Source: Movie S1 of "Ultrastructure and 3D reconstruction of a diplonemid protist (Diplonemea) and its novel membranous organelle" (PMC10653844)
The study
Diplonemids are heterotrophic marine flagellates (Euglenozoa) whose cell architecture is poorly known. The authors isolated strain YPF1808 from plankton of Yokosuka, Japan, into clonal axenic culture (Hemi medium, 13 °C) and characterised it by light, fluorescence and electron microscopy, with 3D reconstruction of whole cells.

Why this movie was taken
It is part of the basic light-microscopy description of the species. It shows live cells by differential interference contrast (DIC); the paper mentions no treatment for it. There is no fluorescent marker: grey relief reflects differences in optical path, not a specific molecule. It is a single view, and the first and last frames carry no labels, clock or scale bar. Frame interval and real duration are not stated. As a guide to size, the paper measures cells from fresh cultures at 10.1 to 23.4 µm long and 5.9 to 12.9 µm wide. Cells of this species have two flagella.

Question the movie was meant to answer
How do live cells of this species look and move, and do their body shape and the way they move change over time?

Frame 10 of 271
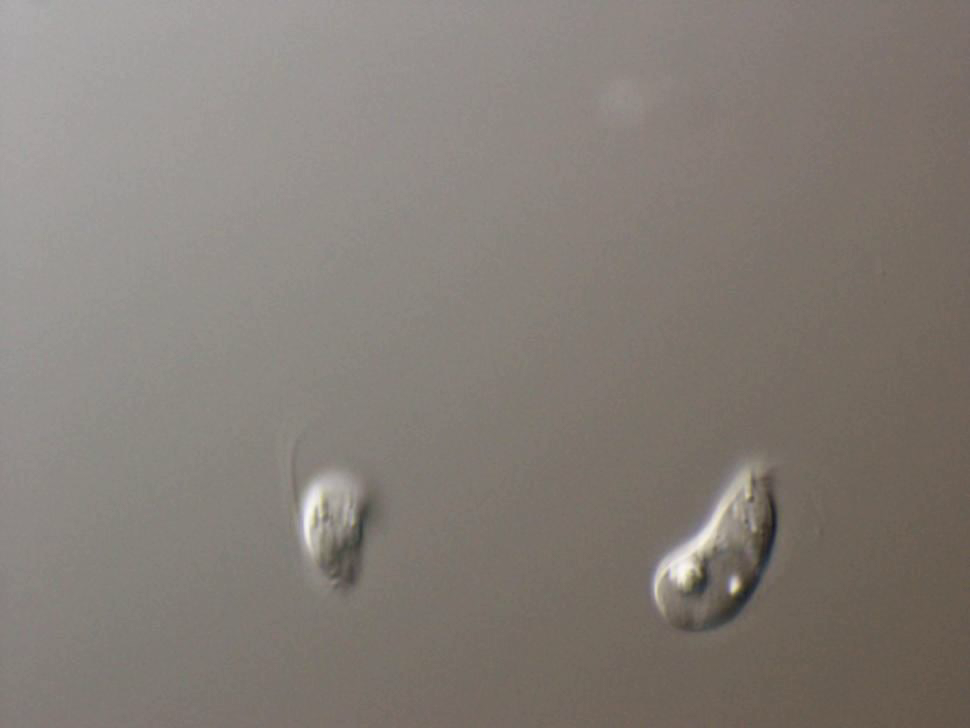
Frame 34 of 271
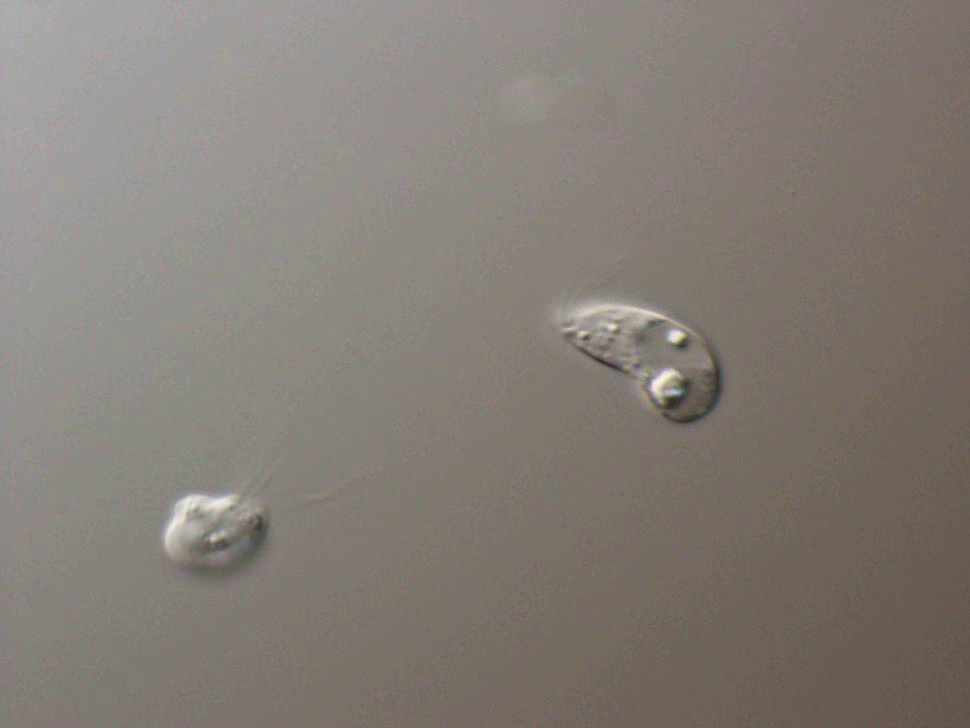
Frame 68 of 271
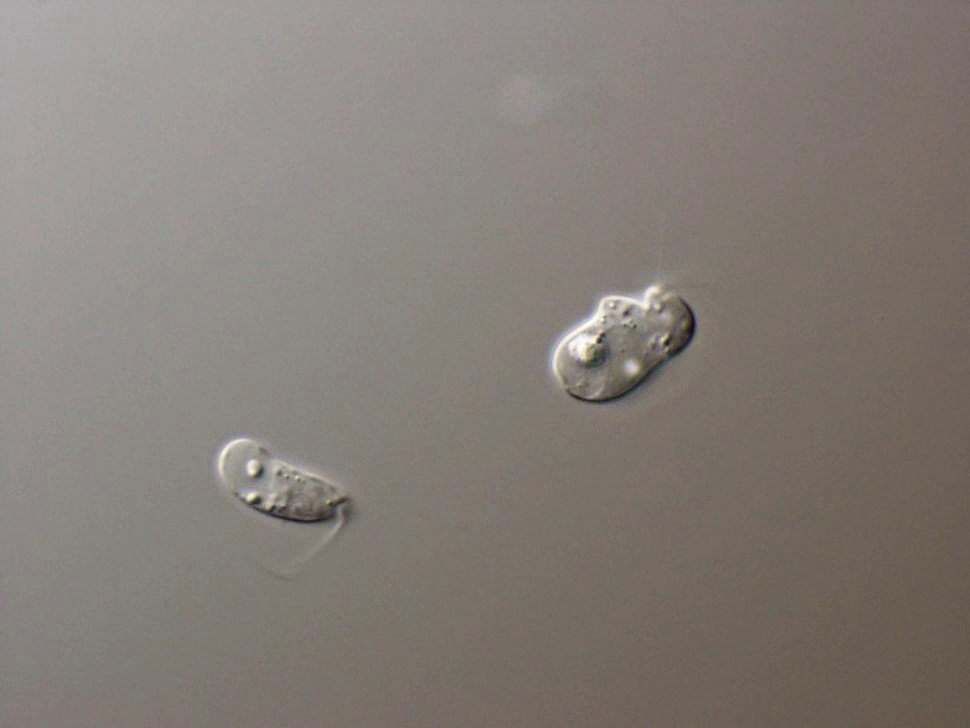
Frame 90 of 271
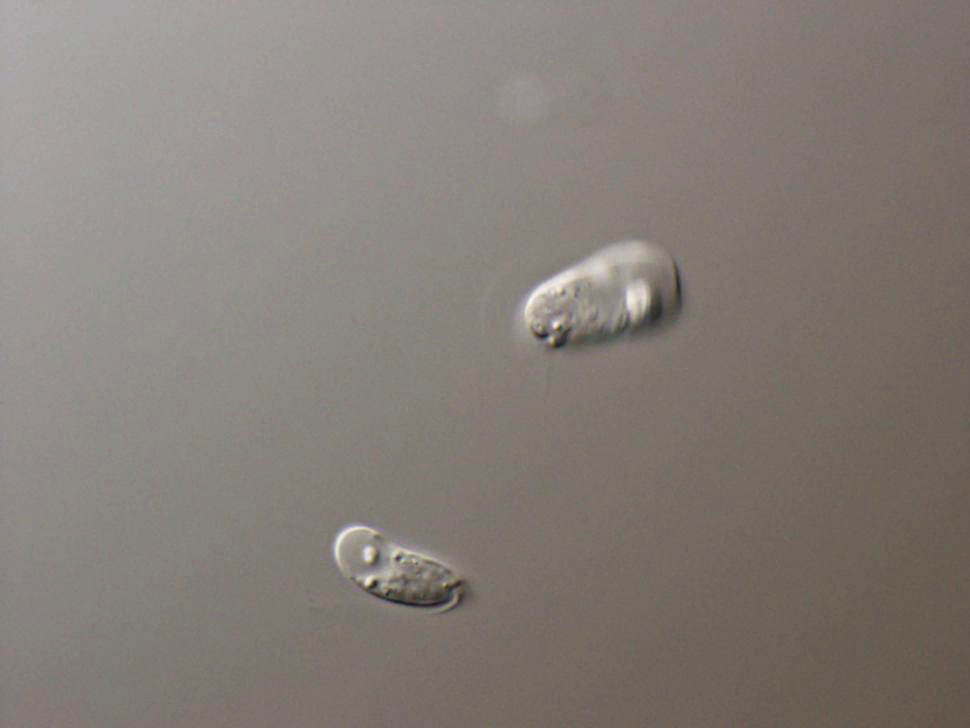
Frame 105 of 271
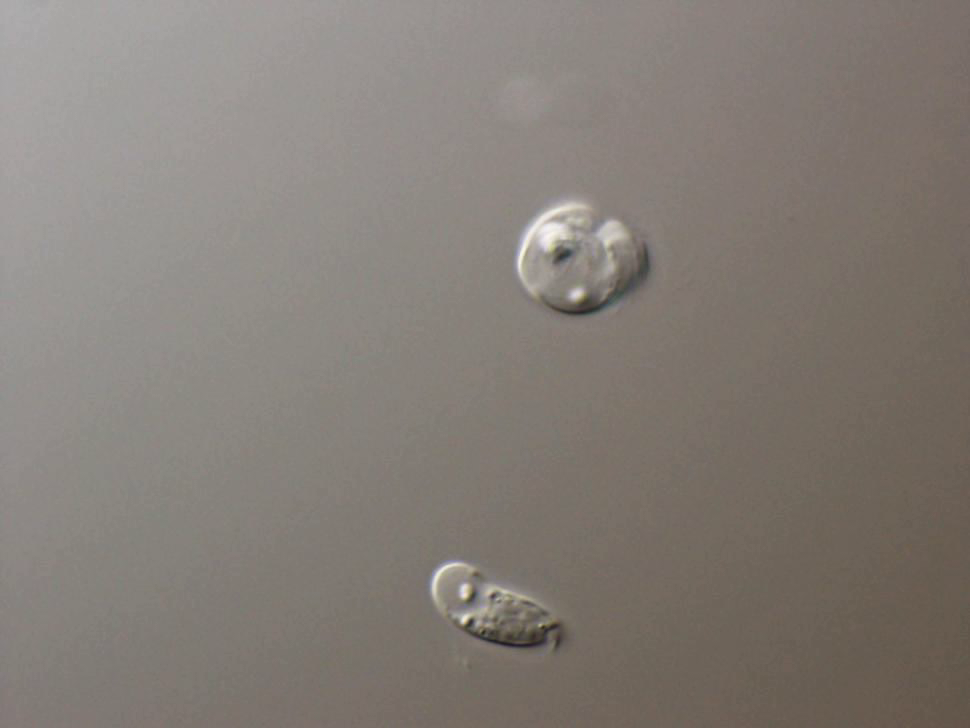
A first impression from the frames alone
One cell passes through tumbling, slow flat travel, backing and fast rolling, like landing on and leaving a surface. The notes describe the slow-to-fast switch. Over the whole movie a longer sequence appears: in frames 10-39 the cell pivots and shows changing faces, from about 55 to 139 it keeps nearly one face and moves slowly, then it backs twice with flagella ahead, and afterwards it rolls and moves about three times faster. Its slow pace is close to that of the first cell, which never rolls. Attachment, gliding, release by reversal and free swimming within one recording would explain this. The speed of the change makes a starvation-driven stage change unlikely, so both behaviours may be available to one cell at any time. Surface contact is inferred.

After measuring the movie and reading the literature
One cell switches from slow travel to swimming
In one short movie, one marine flagellate (1 of 3 cells tracked) backs up and tumbles, travels slowly without rolling, backs up and tumbles twice more, then swims off rolling about three times faster; the source paper already describes all these movements, though not their order in one cell, and contact with the glass was not tested.

What could not be shown comes first. Nothing in this movie images contact with the glass or measures height. The one proxy available, sharpness across the direction of motion, shows no difference between slow and fast forward travel, so leaving the surface is not supported. A test for a leading tip held at the glass looked favourable in cell 2 at first, but failed in cell 1 and vanished when motion blur was avoided. I withdraw it.

The change in behaviour itself is real, in 1 of 3 tracked cells. After removing stage shifts with a haze spot fixed to the slide, this Lacrimia vacuolata cell travels flagellar tip first at a median 7.1 px/frame in frames 55-138, with its body bent to the left of heading in 82 of 82 outlines. In 169-184 it again leads with the flagella, now at 20.7 px/frame, and the bend changes sides (left in 12 of 21 over 169-190). The ratio is 2.9. Cell 1 travels at 8.1 px/frame without rolling when it moves smoothly, and cell 3 is already fast and changing face when it enters.

Between the gaits the cell backs up twice, at 139-147 and 159-164, each run followed by an end-on view. The first reader missed an earlier backward run at 31-36, partly hidden by a stage movement: about 20 px/frame with both flagella straight ahead, then tumbling, then the slow phase. With 3 reversals in one cell, one of them before the slow phase, reversal looks more like general reorientation than release. Its cause is untested.

Gliding remains the best reading of the slow phase, at about 65%, because the paper describes swimming cells as oscillating about the long axis and gliding cells as touching the surface with the anterior tip. Non-rolling swimming close to the glass is the main rival, at about 30%.

The source paper describes every element for this same movie: rolling forward swimming, rotational interruptions, backward swimming with straight parallel flagella, metaboly and gliding. It also says the species forms no separate fast-swimming stage, which already answers the reader's point about a stage change. Diplonema japonicum, the nearest other species read, places gliding and fast swimming in different stages. What is added here is the order of gaits in one cell, the speed ratio and a third reversal. The other two movies show fixed sections and cannot test it. This is a modest description of known behaviour.

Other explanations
1. Slow, non-rolling swimming close to the glass without adhesion: about 30%. For: no focus difference between gaits, no sign of a held tip, flagella sweeping during slow travel. Against: the paper describes forward swimming as oscillating about the long axis, and none is seen for 84 frames.

2. Starvation-induced stage change: below 2%. Against: the switch takes tens of frames at most, the cell stays continuously in view, and the paper says this species forms no other stages.

3. Stage movement or tracking artefact: below 3%. It inflates raw speed at 31-35 and 139-145, but the ratio of 2.9 is measured after correction and in stage-still frames, while cell 1 stays at about 8 px/frame.

4. Response to another cell: below 5%. At 139 cell 2 is well away from cell 1, and cell 3 enters at about 161. One event cannot exclude it.

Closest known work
Nearest: PMC10653844 (source, opened). Same: every gait and flagellar posture, for this same movie. Differs: no speeds and no order within one cell.

PMC5845003 (Diplonema japonicum and D. aggregatum; motility passages opened). Same: gliding, contorting cells; fast cells rotating about the long axis with an anterior flagellar loop. Differs: there gliding and fast swimming belong to separate, starvation-linked stages; here one cell shows slow non-rolling and fast rolling travel within one recording.

PMC6282753 (Aquavolon, search abstract only): rotates when swimming, rarely glides; unrelated rhizarian.

Left as new: the order in one cell, the ratio of 2.9, and the third reversal. No quantitative single-cell diplonemid gait study appeared in the searches. The Lacrimia lanifica description was not found there and not checked.

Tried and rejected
- Steady front end as a sign of a held tip: not repeated in cell 1, and lost when measured across the motion. Withdrawn.
- One preferred body side in slow travel: contradicted by cell 1 at 10-30, left in 5 of 20.
- 'Reversal releases the cell': 1 of 3 reversals precedes the slow phase.
- Leaving the surface: focus proxy shows no difference between slow and fast forward travel.
- 'First cell never rolls': at 55-132 it folds and contorts nearly in place; no full roll was seen in the frames inspected.
- Raw speeds: peak at 31-36 shared by both cells was partly stage movement; corrected.
- First haze tracker was unstable; replaced by template matching.
- Overall sharpness as height: confounded by motion blur; replaced by gradient across the motion.
- Absolute speeds: no frame interval or scale given.

